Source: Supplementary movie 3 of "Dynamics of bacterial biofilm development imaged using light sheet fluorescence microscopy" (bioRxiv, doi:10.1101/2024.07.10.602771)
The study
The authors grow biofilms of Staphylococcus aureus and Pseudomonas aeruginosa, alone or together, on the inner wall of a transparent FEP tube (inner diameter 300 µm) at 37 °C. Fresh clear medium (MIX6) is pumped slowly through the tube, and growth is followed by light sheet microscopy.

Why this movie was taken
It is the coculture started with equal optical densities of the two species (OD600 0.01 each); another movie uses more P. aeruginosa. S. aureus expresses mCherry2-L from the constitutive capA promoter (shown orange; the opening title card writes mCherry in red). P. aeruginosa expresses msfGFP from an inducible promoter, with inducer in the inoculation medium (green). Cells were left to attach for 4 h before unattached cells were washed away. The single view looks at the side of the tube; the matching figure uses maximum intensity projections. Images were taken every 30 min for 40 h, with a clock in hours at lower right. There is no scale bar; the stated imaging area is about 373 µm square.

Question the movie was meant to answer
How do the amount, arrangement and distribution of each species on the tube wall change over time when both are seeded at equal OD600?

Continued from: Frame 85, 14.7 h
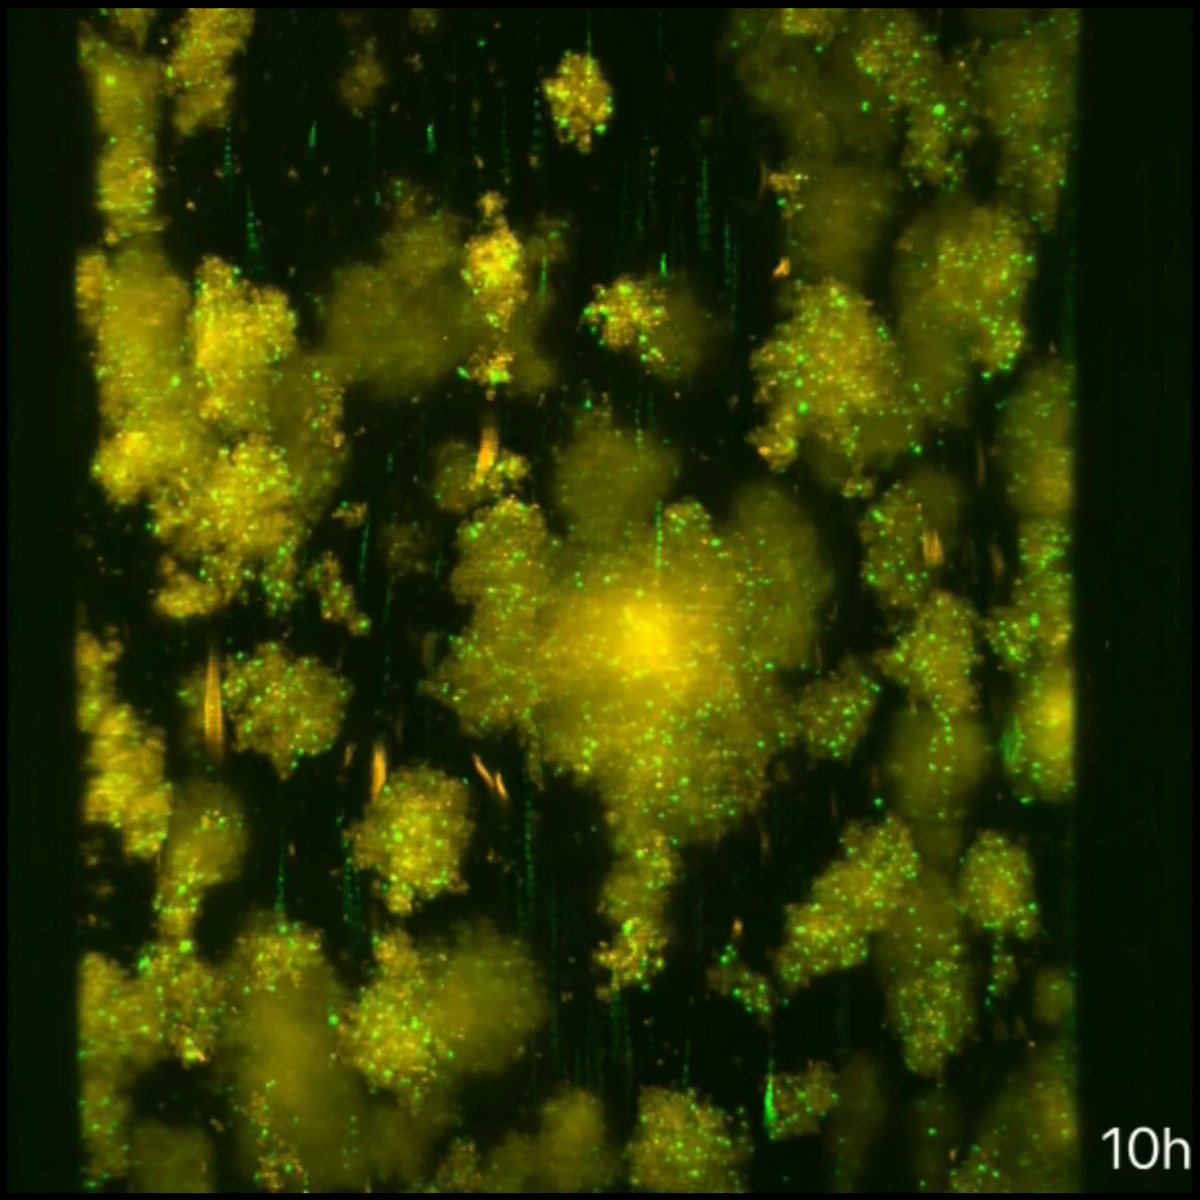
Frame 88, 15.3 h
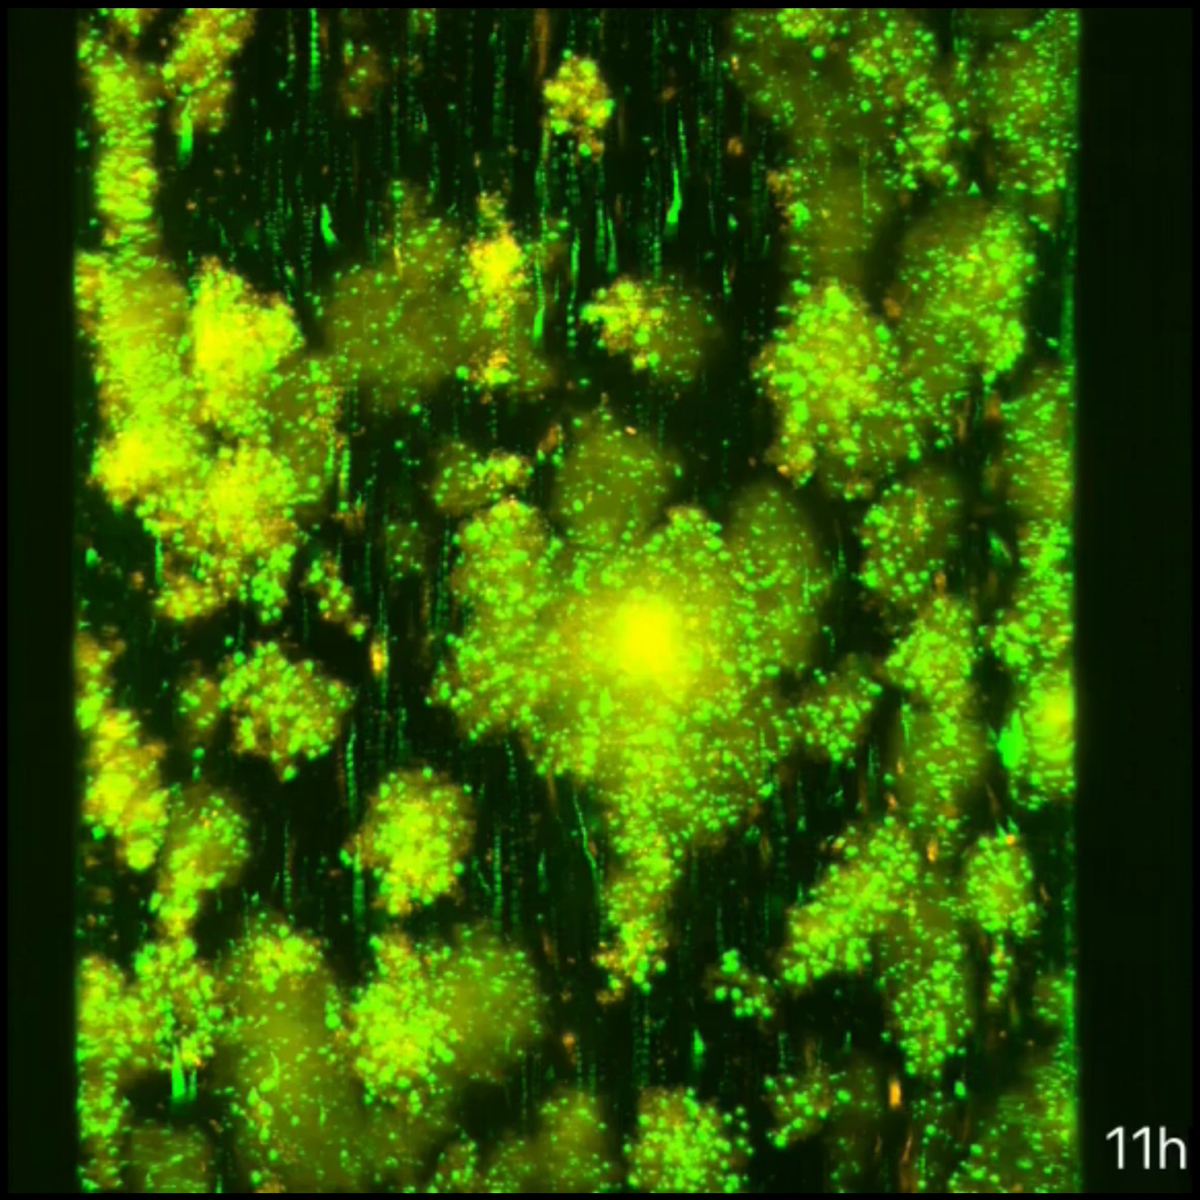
P. aeruginosa now covers S. aureus clusters throughout the tube, using them as its main foothold while the wall between them stays mostly bare. Within a single step its GFP points multiply several-fold, and many widen from roughly 2 to 4 µm. They could be small groups of daughter cells, though brighter signal also makes single cells look larger. One or two divisions alone would hardly explain so large a rise, so recruitment from the flow, stronger reporter expression or a display change probably contributes. Rising GFP also argues against simple dilution of msfGFP made during inoculation.

Many more GFP streaks lie along the flow between clusters, suggesting increased traffic of drifting or tethered cells, which could seed other aggregates.

S. aureus clusters keep nearly the same outlines, so the shift toward GFP is P. aeruginosa added over persisting biomass rather than visible killing. Several mCherry clumps beside the clusters disappear, probably swept away. The main core's diffuse GFP may be scattered light and does not prove invasion.

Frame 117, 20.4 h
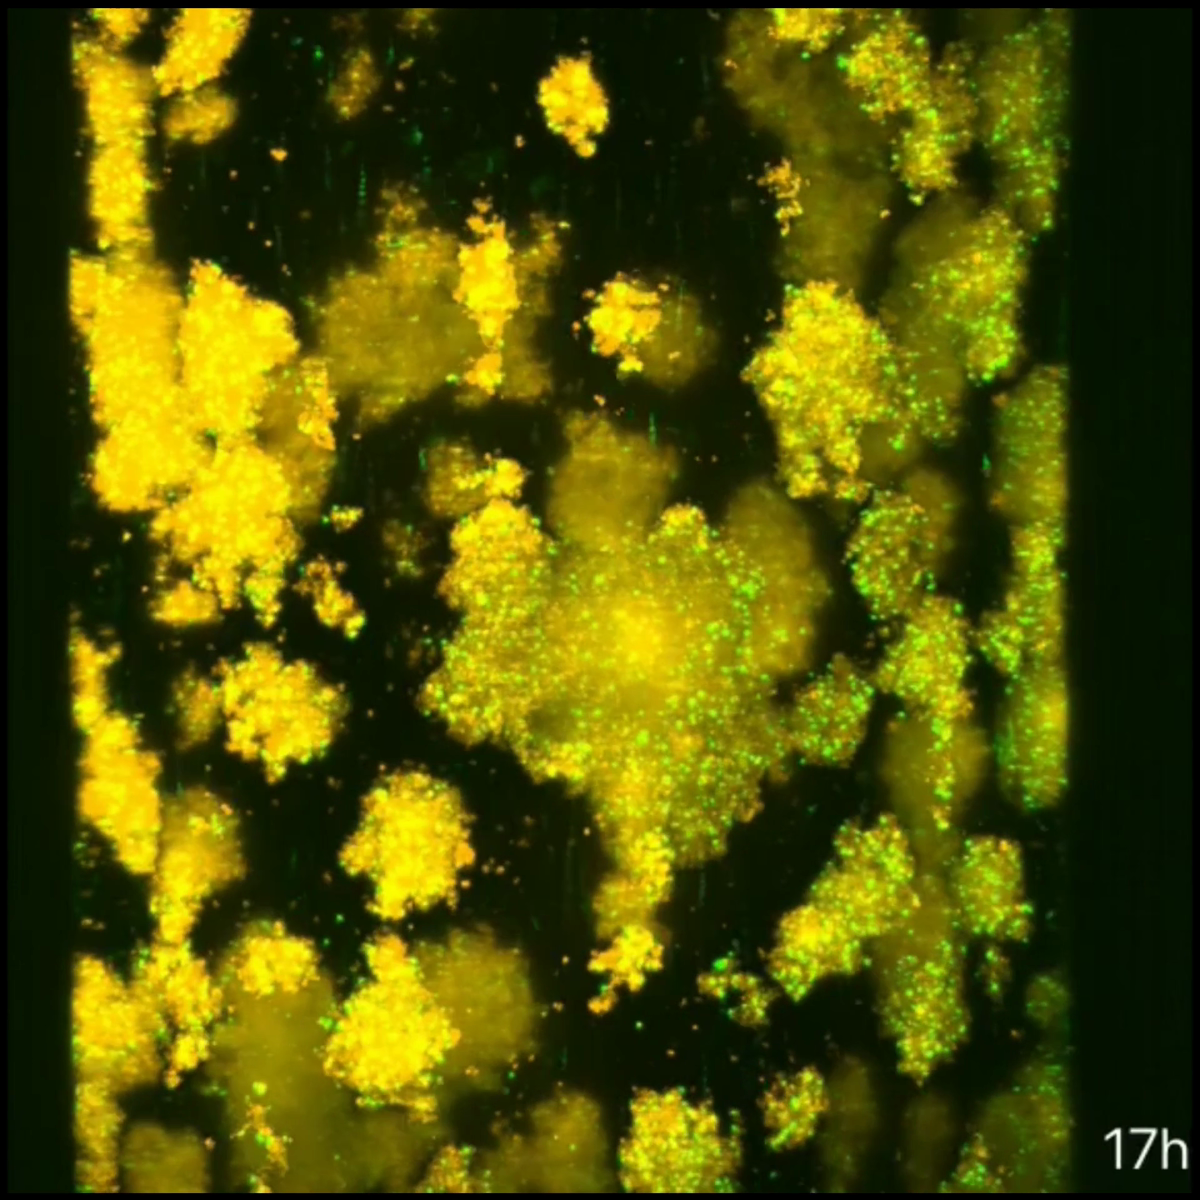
P. aeruginosa's surge of GFP signal reverses, while the S. aureus biofilm persists almost unchanged. By about 12 h on the movie's clock, most GFP streaks between clusters are gone, so the traffic of drifting or tethered cells has largely ended. GFP points on the clusters then shrink and thin by 13 h, with slower change afterward, returning to about the number seen at 10 h. Many remain on the main mass and one flank of the tube, but few stand out on the other, perhaps because of local retention or uneven illumination.

Detachment would explain the lost points, but diffuse GFP fades too, so weaker reporter signal or display scaling probably contributes. The earlier 4 µm points now look more like bright cells than small daughter groups.

S. aureus clusters hold their outlines for about 6 h, suggesting slowed growth or growth balanced by shedding. Until about 14 h their mCherry2-L signal strengthens gradually and more on the GFP-poor flank, perhaps because reporter accumulates when growth no longer dilutes it. By 15 h it rises by about a quarter in one step, equally across the tube, so that jump probably reflects imaging or display rather than expression. No P. aeruginosa-driven clearance of S. aureus is visible.

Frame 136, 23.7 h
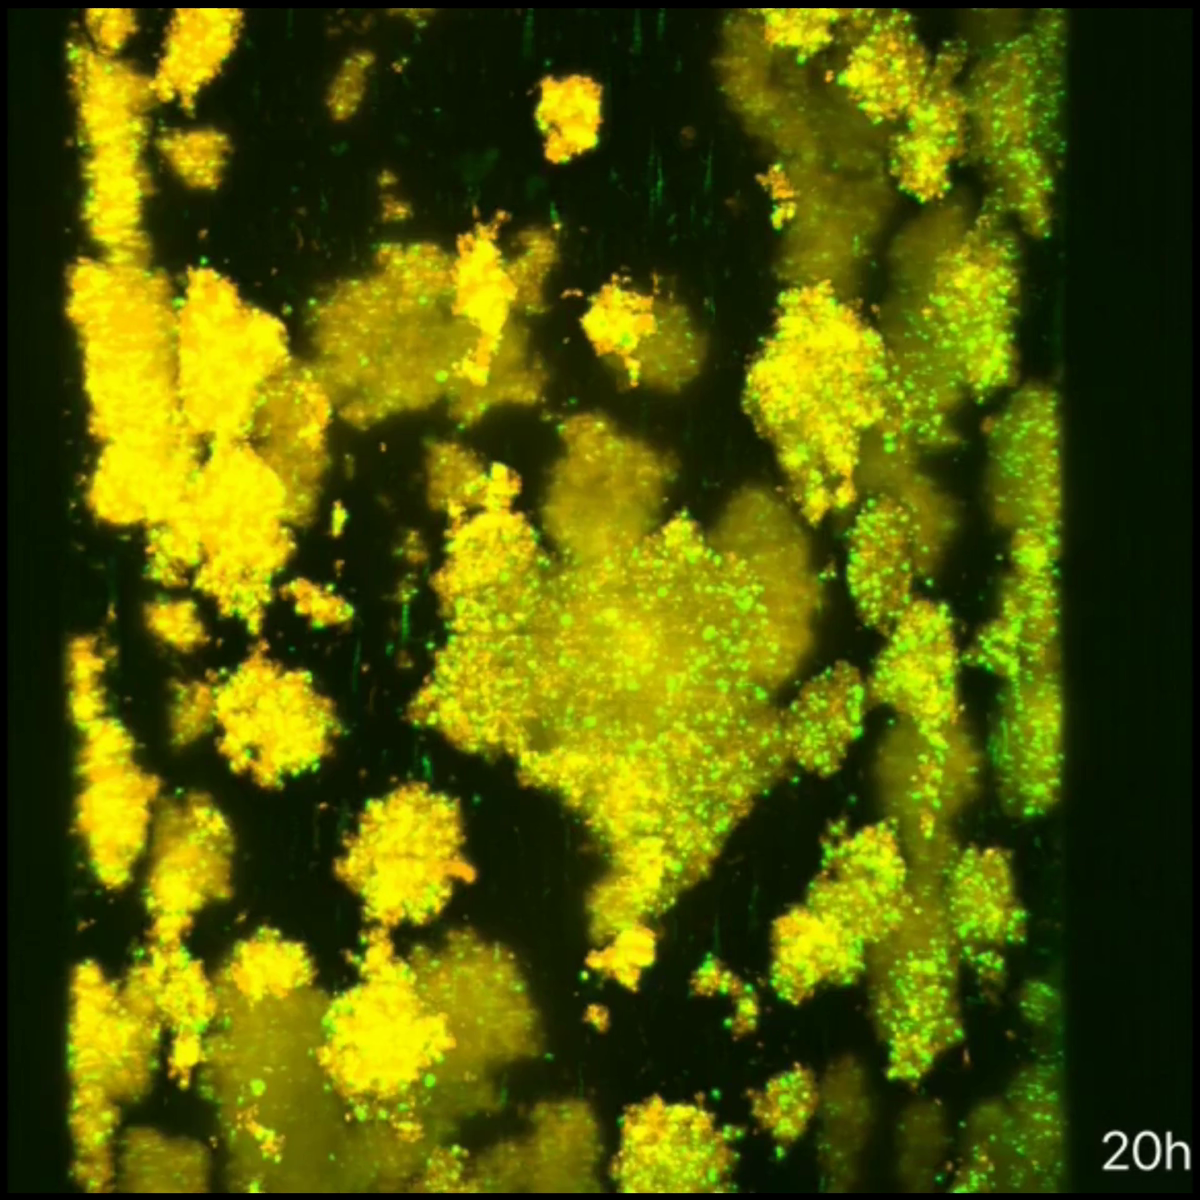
P. aeruginosa regains some visible ground while S. aureus stays near a steady state. GFP points brighten and become easier to see across the main mass and the P. aeruginosa-rich flank, and more appear on a deeper cluster. A few are rounded and about 3–4 µm wide, so small daughter groups are possible again. The gain is gradual while mCherry2-L stays level, which fits slow growth, settlement or reporter accumulation better than a sudden display change. Sparse streaks along the tube fluctuate, suggesting that some cells still drift or sway. The other flank also shifts toward GFP, but diffusely and with few new points, so channel scaling or scattered signal may contribute.

S. aureus is reshaping its clusters more than expanding them. Most outlines change little, the small isolated cluster becomes slightly shorter, and loose specks grow scarcer, consistent with surface erosion. Small clumps turn or stretch along the tube, and a thin bridge briefly links two clusters, probably weak cohesive matrix pulled by flow. One cluster extends a GFP-poor lobe into a finger, perhaps through local growth or partial detachment. The shared small displacement of clusters is probably sample drift.

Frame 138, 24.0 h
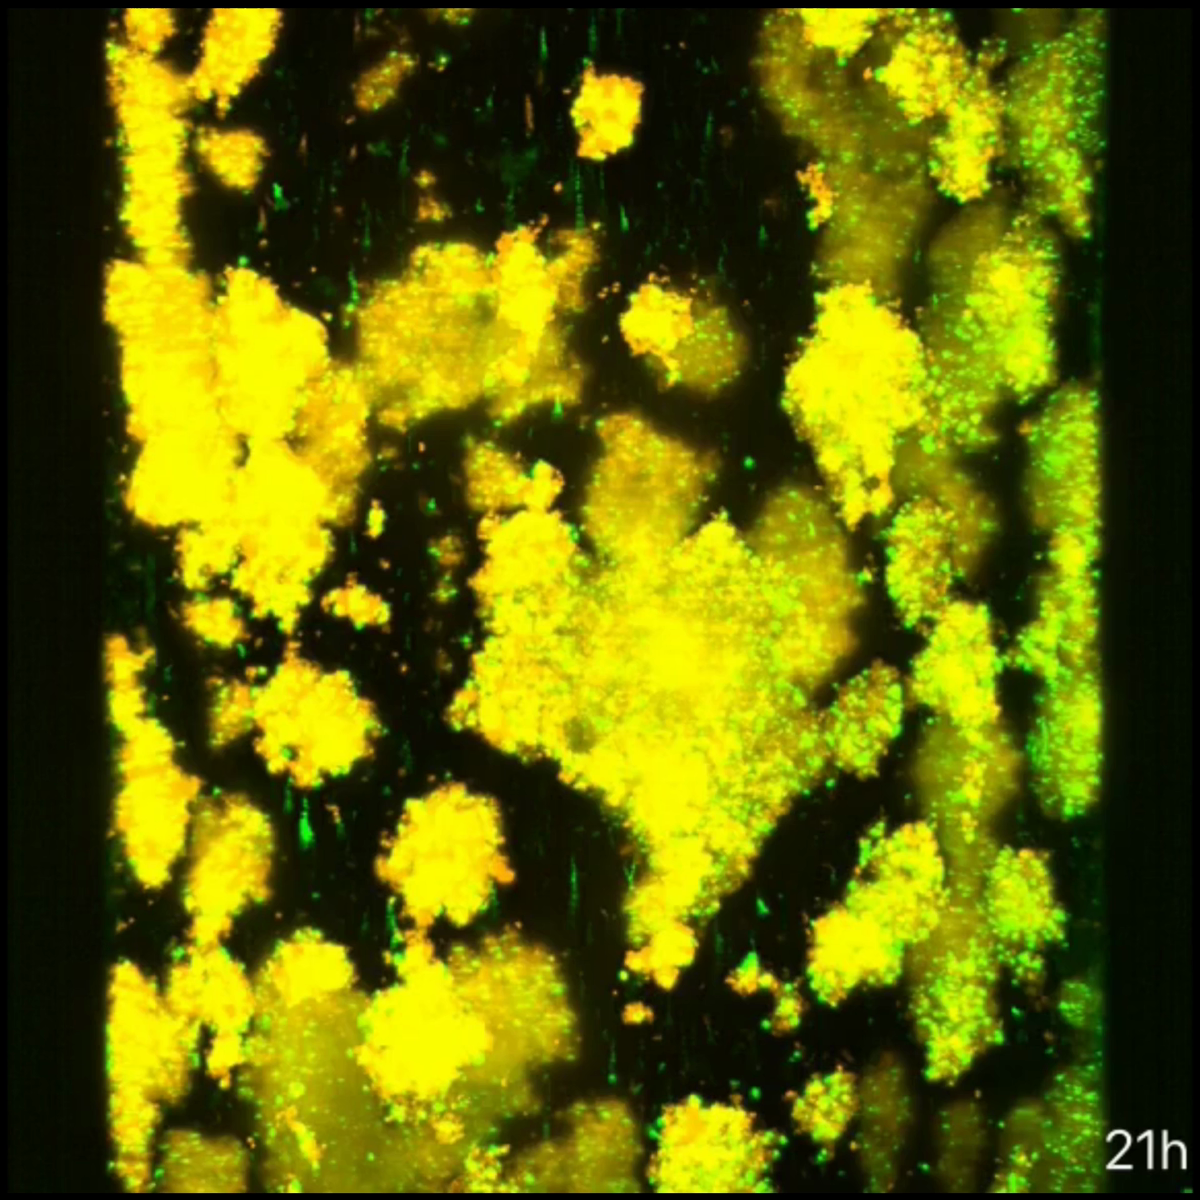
The two-species community shows little real change between 20 and 21 h on the movie's clock: S. aureus clusters keep nearly the same outlines and neighbours. Both reporters brighten in one step as the whole tube shifts by about 12 µm and the background darkens, so repositioning or changed acquisition or display settings are likelier than a burst of growth or expression. The slight widening of clusters may likewise reflect brighter edges.

P. aeruginosa shows the more credible change. Between clusters, its GFP streaks become more numerous and brighter, and short comet-like tufts stand out beside several S. aureus clusters, stretched along the tube. These are probably drifting cells or small tethered groups swaying in the flow, although the brighter image must reveal some already there.

On the main mass, many rounded GFP spots are now masked because both reporters saturate the display. Those still distinct are about as wide as before, so this frame cannot tell whether they are single bright cells or small daughter groups. A few small dark pits are clearer in S. aureus clusters, but local cell loss is unproven and killing remains undemonstrated.

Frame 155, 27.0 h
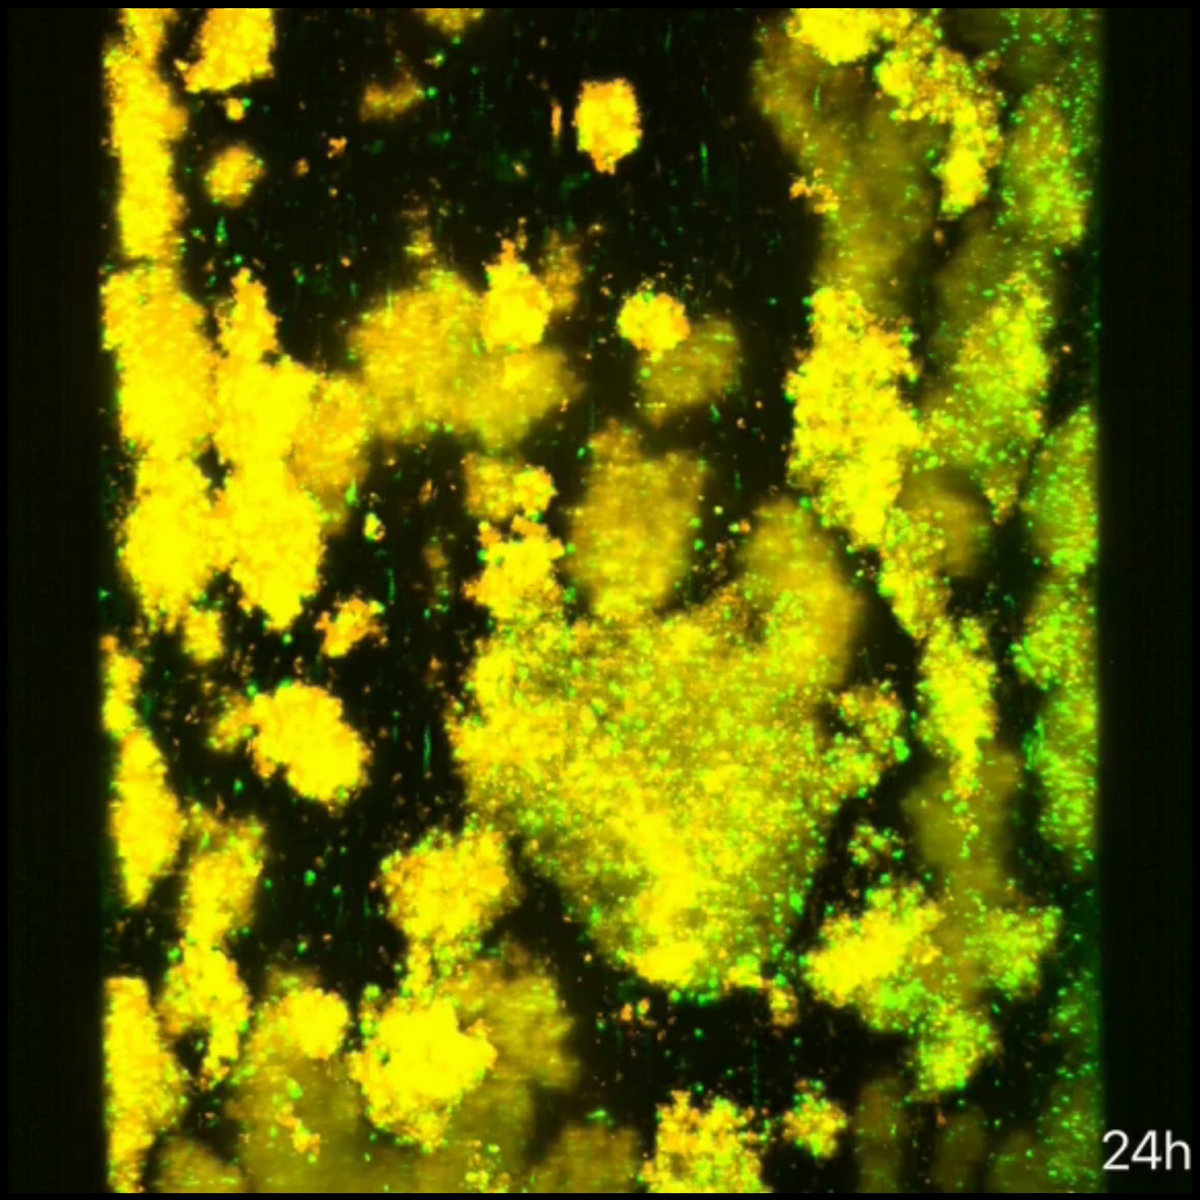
The largest S. aureus biofilm loses mechanical integrity, ending the near-steady state. Its outline barely changes until about 23 h on the movie's clock. Within the next hour its upstream edge recedes by roughly 25–30 µm, uncovering deeper lobes, while its narrow downstream tail broadens about twofold without its tip advancing much. The saturated core becomes dimmer and granular, with GFP points spread through the looser mass, so biomass has probably slumped along the tube and thinned, with some lost.

Rapid rearrangement after hours of stability suggests that the matrix yielded to flow. S. aureus proteases, nucleases or surfactant peptides could have weakened it, and P. aeruginosa enzymes might contribute, but killing is not shown. A neighbouring cluster also turns ragged, small ones shrink, and gaps open on the GFP-poor flank, so erosion is not confined to P. aeruginosa-rich areas.

P. aeruginosa's comet-like tufts largely disappear, while compact specks of both reporters become more common near the loosened mass, probably fragments being released.

